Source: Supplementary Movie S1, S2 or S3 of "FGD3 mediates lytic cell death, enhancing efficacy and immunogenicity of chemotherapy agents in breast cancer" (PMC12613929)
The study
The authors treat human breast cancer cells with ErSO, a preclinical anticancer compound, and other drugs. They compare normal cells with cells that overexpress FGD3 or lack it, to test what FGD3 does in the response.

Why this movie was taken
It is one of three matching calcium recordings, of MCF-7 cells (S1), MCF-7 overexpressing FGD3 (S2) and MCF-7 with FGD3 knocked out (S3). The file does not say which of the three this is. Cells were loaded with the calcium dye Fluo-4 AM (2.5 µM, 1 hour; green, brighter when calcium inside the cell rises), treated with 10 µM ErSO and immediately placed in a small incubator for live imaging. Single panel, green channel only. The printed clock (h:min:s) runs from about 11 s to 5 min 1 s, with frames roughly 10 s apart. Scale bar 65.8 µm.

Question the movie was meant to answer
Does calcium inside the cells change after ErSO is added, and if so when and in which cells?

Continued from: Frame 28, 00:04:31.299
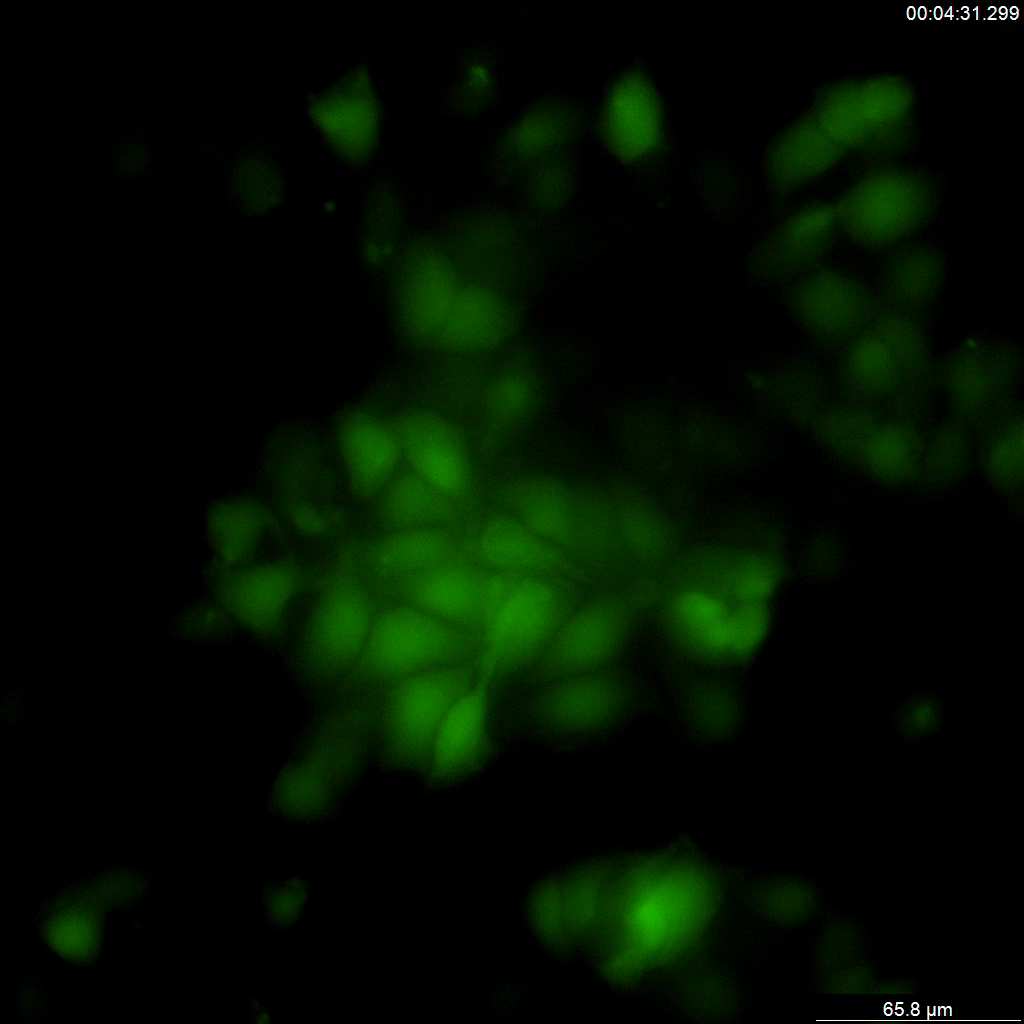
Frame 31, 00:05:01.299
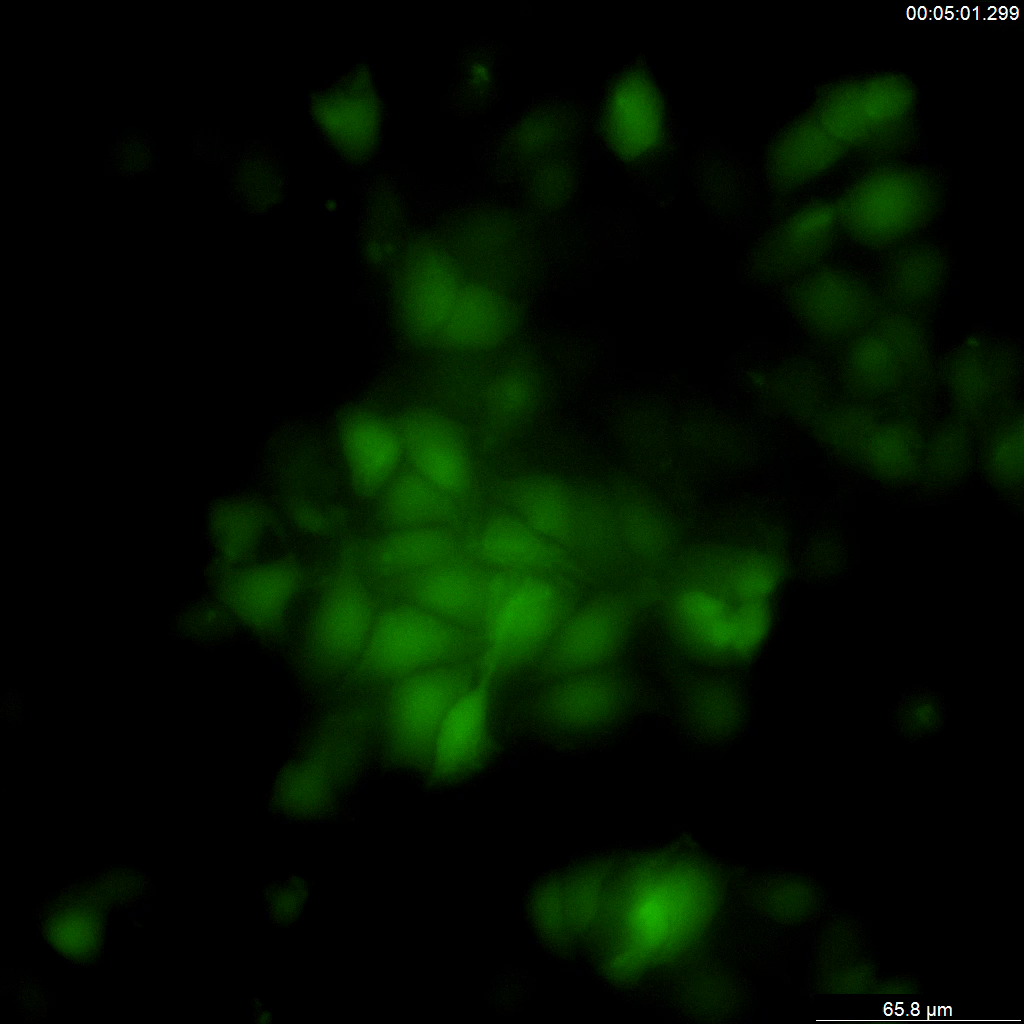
Cytosolic calcium stays high in most responders to the end of the recording at 5:01, with Fluo-4 nearly steady in much of the island's core, the intense flank cells and the separate group. The remaining changes are small and local. The brightest core cell edges up, and one cell on the core's upper side brightens a little while the cell touching it stays level or dims. The faint cell above the island falls back from its renewed rise, so it has made two slow rises in five minutes, and a small isolated cell below the island loses some signal. Different courses in touching cells again favour each cell setting its own balance of release, entry and clearance, though a slight focus change could contribute.

Over five minutes, calcium began rising in the first cells within seconds, recruited nearly all visible cells by about 1:50, peaked across the field near 2:30, then eased only partly; about a quarter of the cells end below half of their own peak. Such persistence may need open IP3 receptors, continued entry or impaired reuptake, which Fluo-4 alone cannot distinguish. No widespread swelling or rupture is visible, so any necrosis would come later. Without a vehicle control or this line's FGD3 status, neither ErSO's share nor FGD3's effect can be judged here.

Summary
MCF-7 cells keep cytosolic calcium low by pumping it into the endoplasmic reticulum (SERCA) and out of the cell (PMCA). In other work on estrogen and the related compound BHPI, estrogen receptor α and PLCγ make IP3, which opens the store (PMC6013567); with BHPI, the reticulum is drained through IP3 receptors that stay open (PMC11886632). Here Fluo-4 already doubles in a few cells between 1 and 11 s, while most are dim or undetectable. About half of the cells eventually seen are visible by 51 s and nearly all by 1:51, and the early cells keep climbing meanwhile. The separate group crests near 2:05 and loses up to half or more of its signal by 3:51; the flank cells follow slightly later, while much of the island's core holds. The fall stops at about 4:00 and a few cells rise again; most end well above their starting signal. Probably store release starts the rise, and open IP3 receptors, entry or weak reuptake sustain it, but Fluo-4 cannot separate these. Touching cells follow different courses, which favours control within each cell. No widespread rupture or clear swelling is visible.

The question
Partly answered. Calcium very probably rises in most visible cells: the total signal passes half its peak at about 1:21, peaks near 2:31 and is still about 85% of that at 5:01. The rise is earliest in parts of the island's core, its flank group and an angular single cell, and later in the pair above the island and scattered single cells, with no wave. Core sharpness is steady from about 1:51, so a focus shift does not explain the peak or the decline. The paper's two sister recordings also show Fluo-4 rising after ErSO, with different courses: in one, cells are recruited slowly and total signal still rises at 5 min; in the other, the typical cell peaks near 1:21 and ends below a third of its peak. The present file lies between them in speed. File numbering would suggest the FGD3 knockout, but nothing in the movie confirms this. With one field each, no vehicle control and no pre-drug baseline, the recordings cannot assign the rise to ErSO or show FGD3's effect, although the authors' caption credits ErSO in all three lines.

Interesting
First, the isolated rounded cell gains about a third in the first 40 s, then fades below its first-frame level by about 2:11 and to roughly a third of it by 5:01 as others stay bright. It may be a compromised cell losing dye, or one sitting higher and leaving focus. The fade is clear; its cause is uncertain. Z-stacks with a membrane-impermeant dye would test this.

Second, two cells flare rather than ramp: a flank cell appears within 10 s at 0:31 and loses over half its peak by 1:21, and a small isolated cell appears at 1:11 and is gone by 1:41. Brief store-release spikes fit both, but dye loss or detachment could end the signal. One member of the distant pair fades more slowly, from about 2:01 to 3:51, while its partner dims and then partly recovers. Confidence in these courses is high, in their causes low. Faster imaging with a ratiometric calcium sensor would separate them.

Third, some flat cells near the separate group show a rounder, brighter centre from about 1:51 to the end, possibly the nucleus. This could be nuclear calcium, which in other work mirrors cytosolic calcium (PMC8467696), or simply greater thickness or different dye behaviour there. Confidence is low to moderate; confocal imaging with a nuclear stain and nucleus-targeted calcium sensor would tell.

